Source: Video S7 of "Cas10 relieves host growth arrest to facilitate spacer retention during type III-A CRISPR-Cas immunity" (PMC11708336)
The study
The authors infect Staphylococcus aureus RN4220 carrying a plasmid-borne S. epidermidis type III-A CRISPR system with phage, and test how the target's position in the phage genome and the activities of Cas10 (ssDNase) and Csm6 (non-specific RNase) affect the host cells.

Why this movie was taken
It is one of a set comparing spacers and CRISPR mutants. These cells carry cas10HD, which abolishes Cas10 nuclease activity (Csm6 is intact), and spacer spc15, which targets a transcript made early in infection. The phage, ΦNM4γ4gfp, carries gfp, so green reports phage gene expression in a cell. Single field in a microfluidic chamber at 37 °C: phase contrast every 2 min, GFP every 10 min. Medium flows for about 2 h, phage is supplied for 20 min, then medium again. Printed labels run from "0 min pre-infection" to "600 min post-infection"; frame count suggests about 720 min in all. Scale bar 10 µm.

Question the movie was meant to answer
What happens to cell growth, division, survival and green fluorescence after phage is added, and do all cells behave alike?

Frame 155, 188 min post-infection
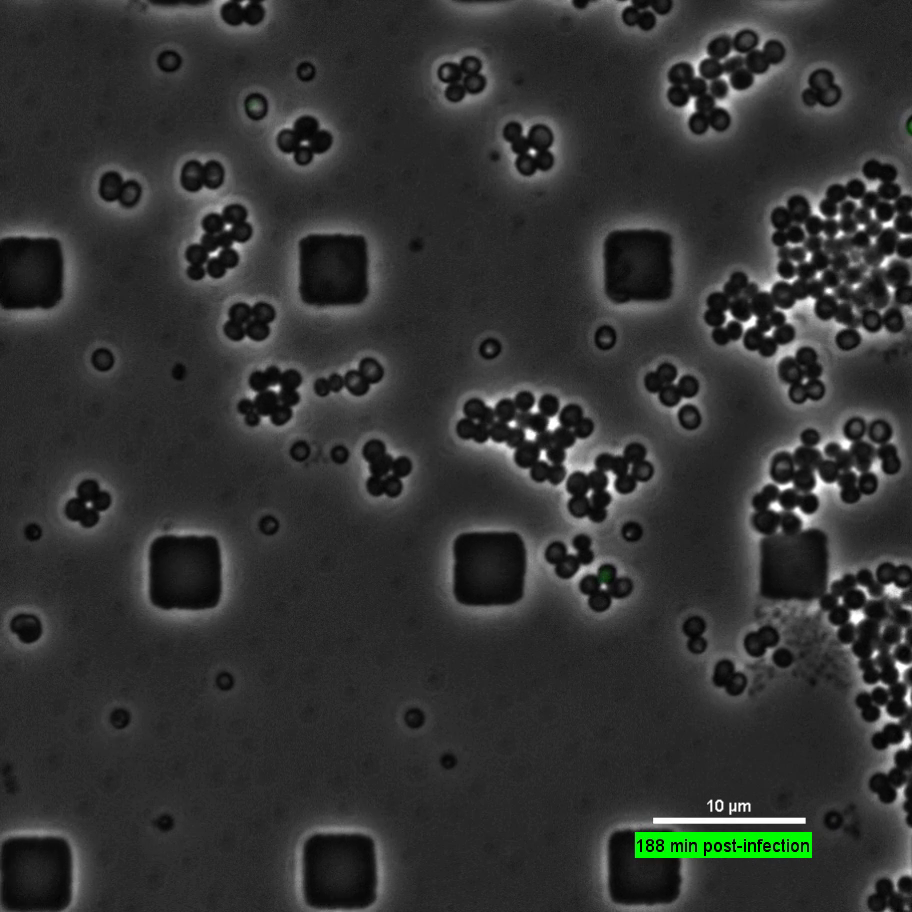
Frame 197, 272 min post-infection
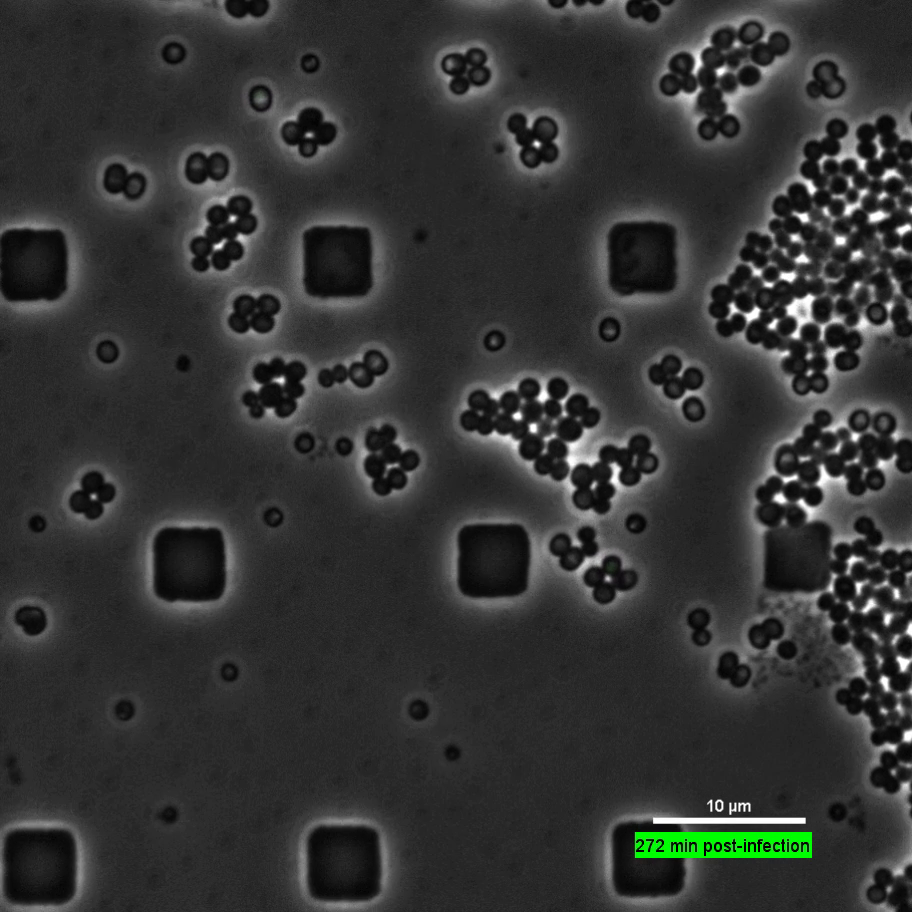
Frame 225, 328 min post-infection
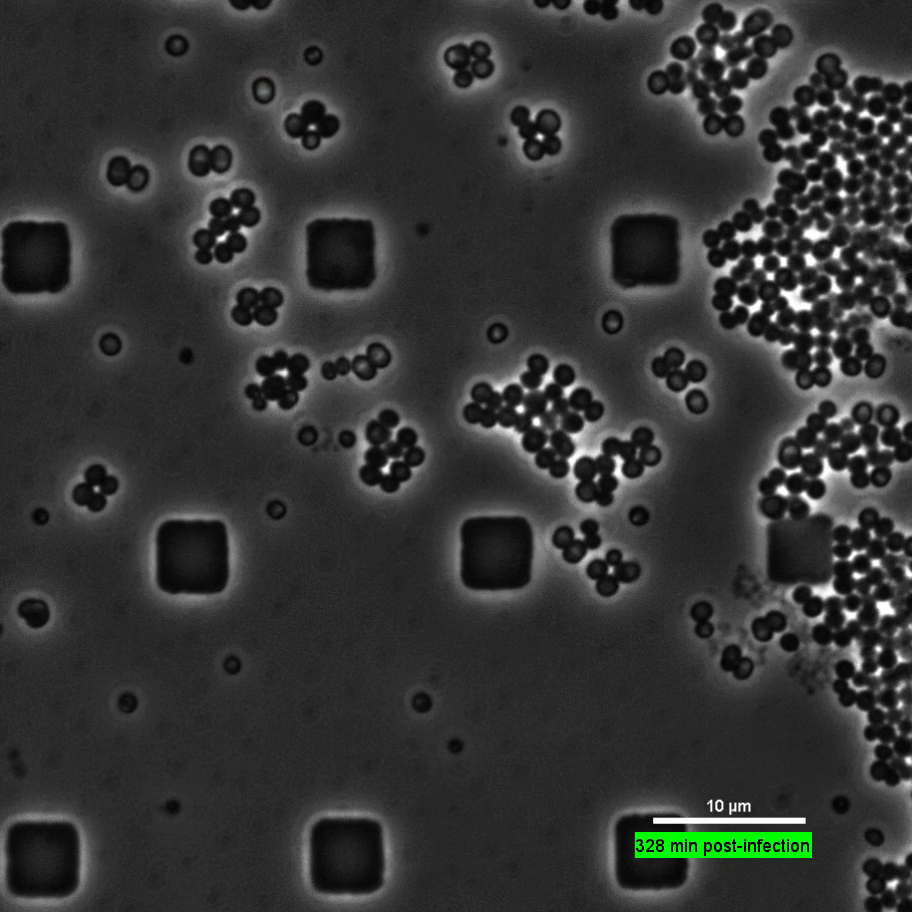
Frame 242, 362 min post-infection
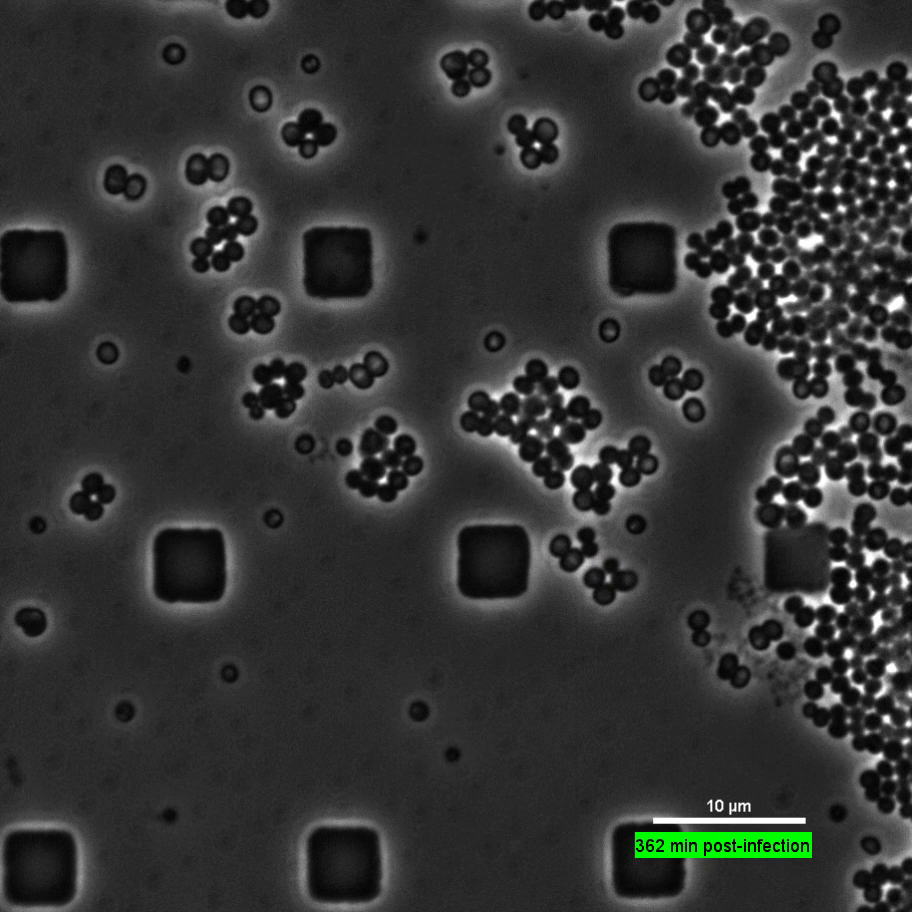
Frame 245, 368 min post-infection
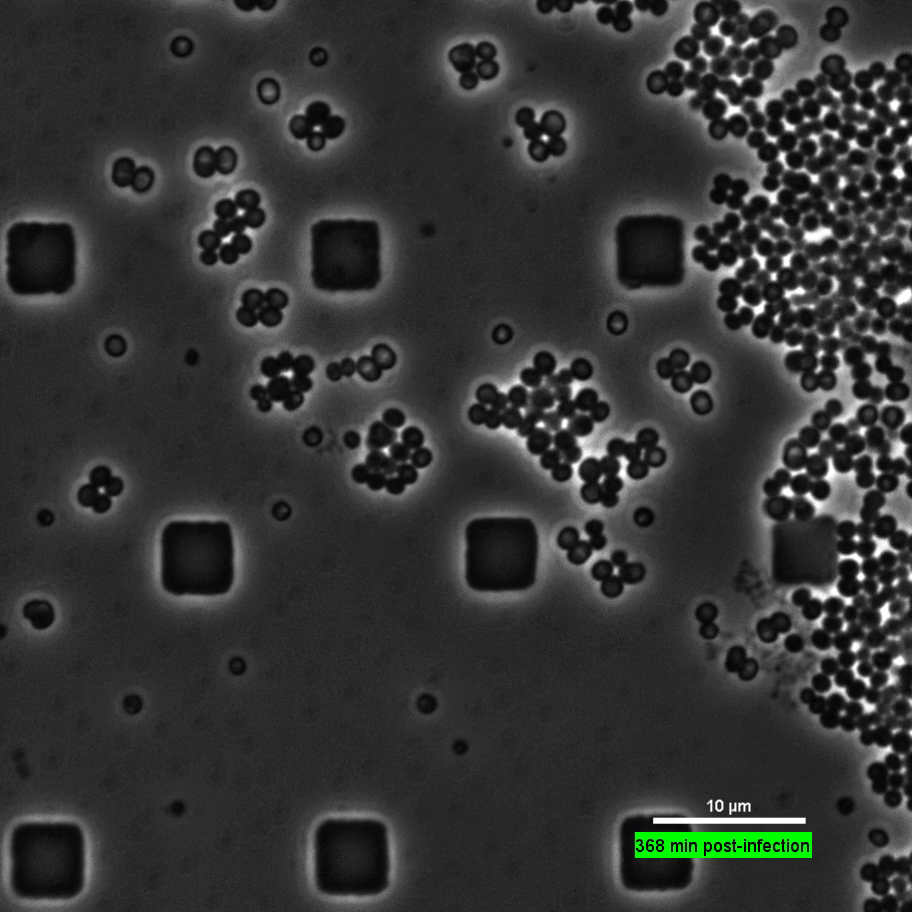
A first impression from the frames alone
Division restarts at widely scattered times, from about 2.5 h to 8 h after phage. Seen: nearly all groups are flat by 34-104 min. The right-hand colony and left-of-centre group visibly gain cells by 188 min, the upper colony later, one cell of a top foursome at about 398-430 min, and one cell of an upper-left doublet at about 490 min. The last trio then stays a trio. Inference: exit from arrest may be a rare, cell-autonomous event with a broad waiting time, like persister awakening, perhaps when phage DNA is lost or cyclic oligoadenylate falls below the Csm6 threshold. Some late splits may only be old septa opening, which would not be recovery.

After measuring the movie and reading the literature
Few stalled cocci resume; times are scattered
After phage attack most groups of these bacteria stay stalled, a few start dividing again at scattered times (one is never stopped, one restarts at about 2 h, one as late as about 7 h), and the latest "division" reported, at 8 h, is only an old cross-wall snapping open.

Infection cannot be seen in this movie: the spacer suppresses the GFP reporter, there is no mock movie of this strain, and the five other movies opened fill before late restarts could be scored. What follows concerns growth; cause is untested.

In staphylococci whose Cas10 cannot cut DNA, phage recognition leaves the RNase Csm6 active and growth stalls. After pillar-based drift correction I followed outline area in 15 groups. Nine show no sustained growth until neighbouring colonies reach them, though all nine were growing before phage. One makes a single split. Five go on to grow.

Those five do not share a start. The group left of centre is never flat: a septated cell separates at 38-50 min and one daughter keeps enlarging, so its start precedes the claimed 2.5 h. A foursome below the right colony is nearly flat to about 118 min; one cell splits at about 130 min, another near 195, and a daughter again near 258, while two sisters stay unchanged. The upper colony has splits at 70-160 min, and a cell unchanged for hours splits at about 306 min. The central group rises slowly, pauses, and rises again.

The clearest late restart is one coccus of the top foursome. The group is flat to about 190 min; the coccus becomes bright, the area gain is measurable from about 300 min, and it divides at 406-418 and 472-474 min and again by about 500 min, its sisters unchanged. A second cell hidden beneath it is not excluded.

The 490-min event is not recovery. A cross-wall visible since phage addition opens within one 2-min step, without growth before or after.

Evidence against my reading: the first split in the lower foursome may also be an old septum; two groups creep up 7-9% without restarting, so small gains mean little; and dark area in the right colony does not rise until about 288 min, contrary to its appearance at 100-170 min, so its start is unsettled.

So scattered division times are real, but few and mixed with uninterrupted growth and one septum opening. The source paper already reports that about 23% of cas10HD cells with another spacer exit arrest, with variable timing in the wild type; for this video it says only that proliferation stalled, and its figures show bulk curves and unscored stills. What remains is lineage timing in another spacer, from one field. Many fields, mock infection and a phage-DNA marker would decide.

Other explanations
1. Every group waits and then wakes with a broad cell-autonomous time, 2.5-8 h (first reader): about 20%. FOR: O, Q and A divide at different times next to silent sisters. AGAINST: I never stops, D is not growth, 9 of 15 groups never restart.
2. All sustained growth is from cells that never stopped and late events are one-off splits (the stated refuter): about 15%. FOR: I, D; slow growth in K. AGAINST: A flat to about 190 min and then divides more than once; O near flat to 118 min and then three divisions.
3. Cells dormant before phage: true of three single cocci, but A grew 817 to 1279 px in the 40 min before phage; about 10% for A.
4. A is a dying swollen cell with another cell growing beneath it: about 15%. No cell was seen arriving, but the bright lobe and dark body permit it.
5. Drift, focus or spliced frames: under 3%.

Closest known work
Nearest, opened: PMC11708336 (the source). Same: a subset of Csm6-arrested cells resumes growth after a variable delay, fewer without Cas10 nuclease. Differs: shown for spc47 in sorted GFP-positive cells, timed by well OD; left as new is direct lineage timing for spc15 cas10HD in one field. PMC10888962 (preprint, opened by passages): time to resume growth variable and not related to GFP. PMC4999543 (abstract only): S. aureus daughters separate by millisecond mechanical cracking, the likely kind of event in D. PMC10561596 (abstract only): single-cell variability of CRISPR clearance in E. coli, different system. PMC7101355 and PMC6599890 (abstracts only): Csm6 degrades its own activator, biochemical.

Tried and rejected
My first reading, that early events were mostly never-stopped growth and the right colony had no silent phase, did not survive a check: O and Q show near-flat intervals before growth, and right-colony area did not rise early. Chained registration under-corrected drift. Threshold areas lost pale cell centres; replaced by filled outlines. Automatic cell counts failed on known groups (A, four cells, counted as 1; G, four, as 1-2), so the right-colony counts (32-39 in the first hour, 73 at 328 min) are not used. The green-pixel count mostly reads the green label. Texture coverage is crude. A waiting-time fit was not tried: too few events.

